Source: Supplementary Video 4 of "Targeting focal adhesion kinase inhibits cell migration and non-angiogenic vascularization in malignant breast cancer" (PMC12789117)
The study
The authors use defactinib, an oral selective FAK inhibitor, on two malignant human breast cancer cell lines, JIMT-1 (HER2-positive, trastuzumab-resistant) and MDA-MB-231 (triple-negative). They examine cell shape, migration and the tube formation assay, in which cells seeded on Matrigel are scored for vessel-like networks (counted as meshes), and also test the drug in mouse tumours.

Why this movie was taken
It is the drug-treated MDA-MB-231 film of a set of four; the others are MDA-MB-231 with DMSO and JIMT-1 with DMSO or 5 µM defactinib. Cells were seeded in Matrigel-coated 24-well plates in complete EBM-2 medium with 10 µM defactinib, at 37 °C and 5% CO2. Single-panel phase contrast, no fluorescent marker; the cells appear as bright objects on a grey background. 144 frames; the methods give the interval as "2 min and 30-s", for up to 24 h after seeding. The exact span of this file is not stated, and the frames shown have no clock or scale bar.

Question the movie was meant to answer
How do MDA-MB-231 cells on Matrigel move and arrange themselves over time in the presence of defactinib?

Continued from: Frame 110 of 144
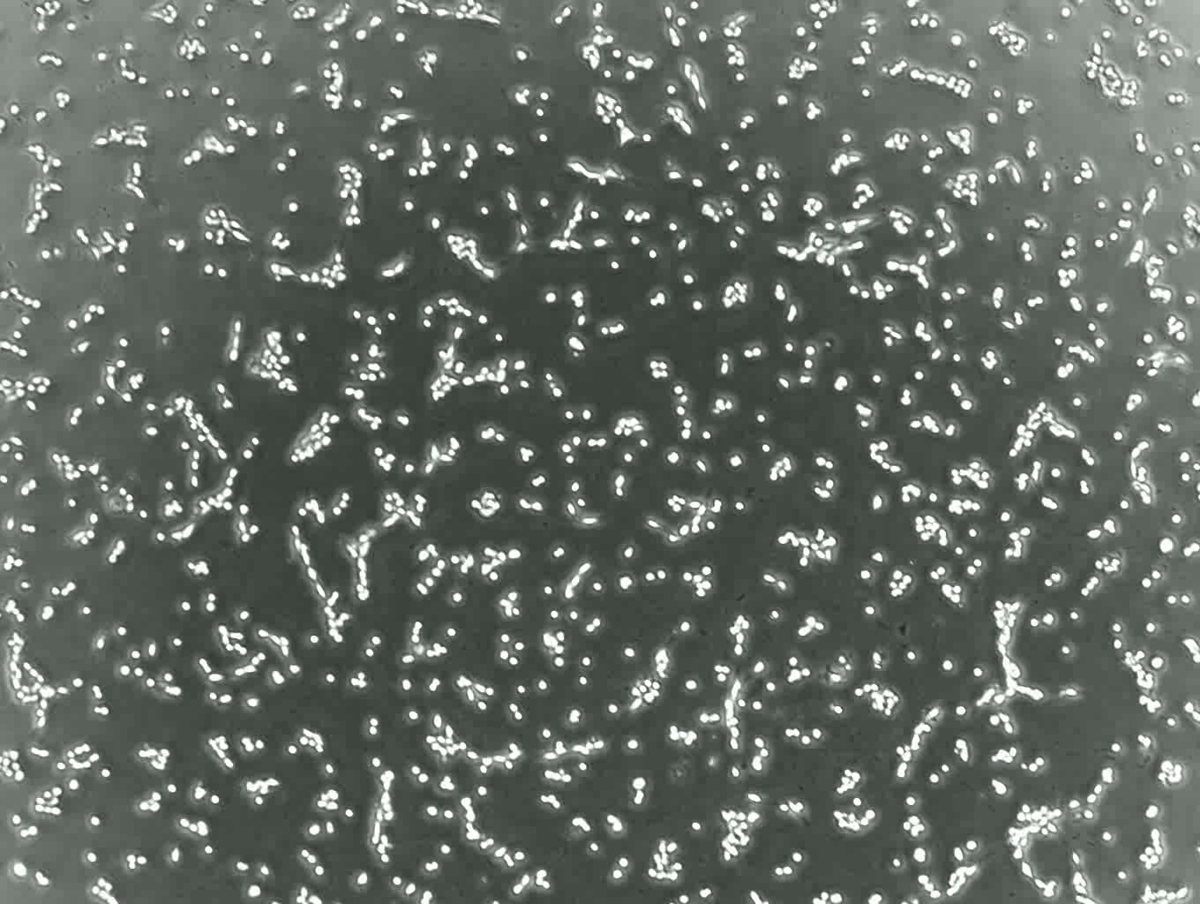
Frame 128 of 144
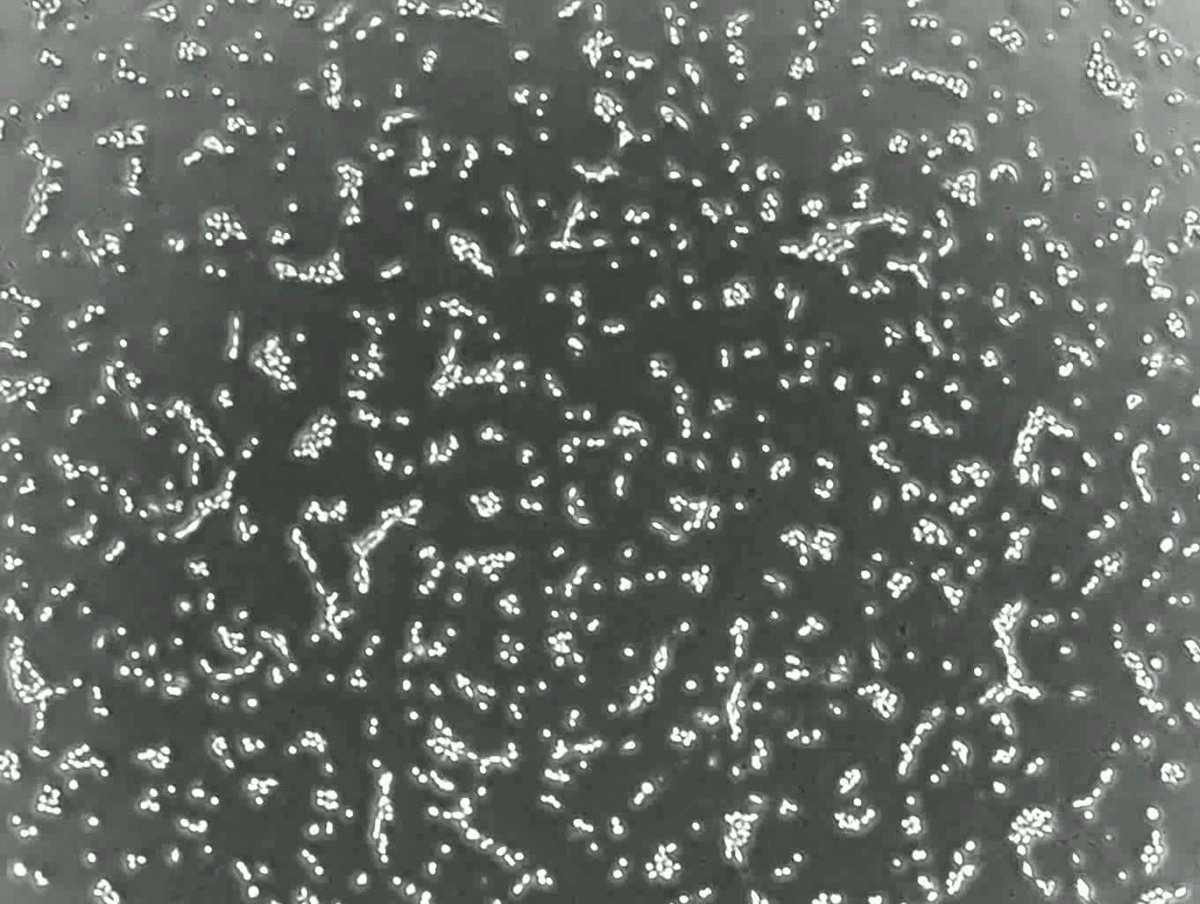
The MDA-MB-231 cells can still consolidate a few cords under defactinib, but tension continues to pull weaker links into separate clumps. Left of centre, the bent cord absorbs the cluster above it, mostly between frames 116 and 122, and becomes a thicker strand with elongated cells along it. Polarised cells probably pull along a shared axis while holding on to one another. The straight cord beside it stays separate.

At the lower right, the former loop's side arm detaches as the cells at its base draw into a rounded clump, so the mesh-like unit does not re-form. The stacked cord loses its thin outer process while its junction persists, and the lower-centre cord shortens further. Weak gel anchorage under FAK inhibition would fit these retractions, though untreated cords also remodel.

A few cells look pale and blurred, perhaps flattening, blebbing or out of focus; death cannot be inferred. Most cells remain round and nearly stationary, leaving disconnected islands.

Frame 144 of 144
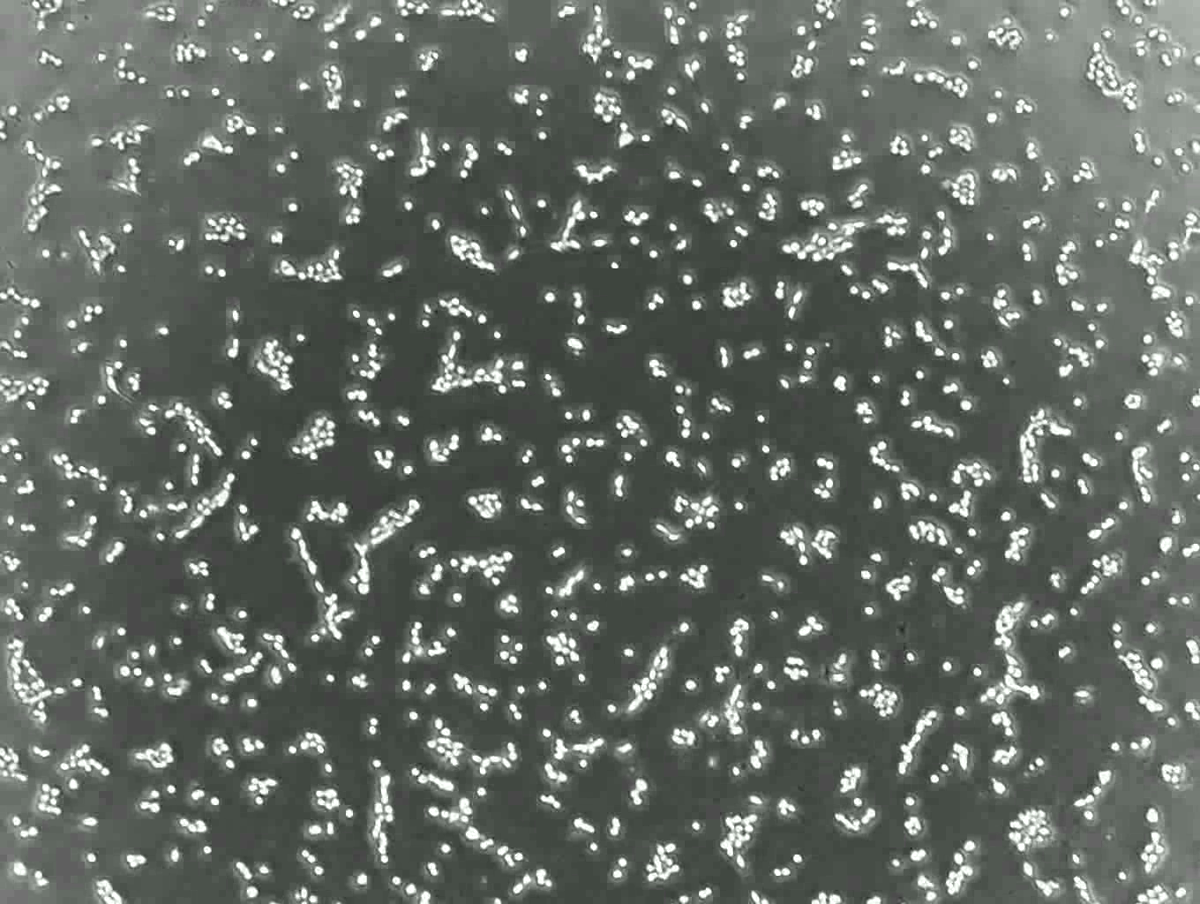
The MDA-MB-231 cells end the film still contractile but unconnected: traction continues to shape individual groups without joining them. In the lower centre, one cord draws out into a slim, straight spindle, while its neighbour shortens into a small angular clump. At the lower right, the stacked cord's stem thins and partly separates from its top cells, and its junction bunches up. Nearby clumps round into rosettes, suggesting that cell–cell cohesion and cortical tension outweigh grip on the gel. The thick bent cord left of centre survives but narrows at its bend.

Some upper-left cells become pointed or angular, so polarisation remains possible late on, though only in a minority. Most cells remain round and nearly stationary.

Overall, defactinib-treated cells here build and remodel short cords, but no stable mesh network forms. In the DMSO film, cells seeded at about the same density flatten early and still hold a broad meshed network late on, so the failure goes with the drug and not with sparse seeding. Poor adhesion maturation and turnover without FAK kinase signalling would fit; Pyk2 inhibition, other targets at 10 µM, reduced viability or a difference between gels could contribute, since each condition is one field.

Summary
MDA-MB-231 cells on soft Matrigel normally use integrin–FAK signalling to turn over adhesions while actomyosin pulls, which can draw cells into a network. Here, with defactinib, the cells start round and unspread (frame 1). They close up into chains and clumps within about seven frames, perhaps partly by settling. By frame 22 a minority elongate, and these cells appear to drive most later rearrangement. Between frames 39 and 74, short cords form, but some loosen or break. At the lower right, a ring of cells nearly closes around bare gel at about frames 48–69; it then shrinks while its gaps widen, is open by about frame 105, and its junction ends as a rounded clump. Left of centre, a bent cord assembles by frame 110 and thickens by about frame 122. Most cells stay round and nearly stationary, movement declines further late on, and the film ends with separate islands. Pulling therefore persists, but links between groups seldom last. Clock times are uncertain: a 2.5-min interval would give about 6 h, 24 h about 10 min per frame.

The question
With defactinib, most MDA-MB-231 cells move short distances and remain round, while a minority polarise and gather neighbours into clumps and short cords. These structures remodel, but no stable connected network forms. The movie answers this descriptive question clearly: frames 1 and 22 show chains, clumps and first elongation, frames 74 and 110 cord turnover, and frame 144 disconnected islands. The one mesh-like ring, best closed at about frames 48–69, is transient. The DMSO film makes the comparison: from about the same starting density, untreated cells flatten by frame 7, and by frame 39 most belong to a meshed network, with about twenty meshes against none or one here. Sparse seeding and ordinary remodelling therefore do not explain the failure. FAK inhibition is the likely cause, but each condition is one field, and Pyk2 inhibition, other targets at 10 µM, reduced viability or gel differences are not excluded. Fine protrusions are not resolved.

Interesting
First, a fine thread joins two groups left of centre at frame 74, and a cord follows roughly the same path by frames 110–144. The thread could be a stretched process or strained matrix that guides cells. I am fairly sure of the sequence, less of guidance. Membrane and collagen IV or laminin imaging, with laser cutting of the thread, would test it.

Second, elongated and round cells coexist from about frame 22 under the same drug. Incomplete FAK inhibition, kinase-independent scaffolding, local gel or viability could divide them; Pyk2 is a weaker candidate because defactinib also inhibits it (PMC4649458). The mixture is clear, its cause unknown. Single-cell tracking with pY397-FAK and pPyk2 staining, a viability dye and a kinase-dead FAK rescue would help.

Third, some groups round into compact clusters, including the former ring's junction (frame 144), although this line lacks E-cadherin. The area covered by bright cells falls by about a fifth here but rises by more than a quarter with DMSO, and about a third fewer separate cells can be resolved by the end, through tight packing and perhaps some loss. Cohesion and contractility may exceed grip on the gel. I am fairly sure of compaction, unsure of mechanism. Nuclear labelling, traction microscopy, myosin inhibition and blocking other adhesion molecules, with DMSO controls, would test this.

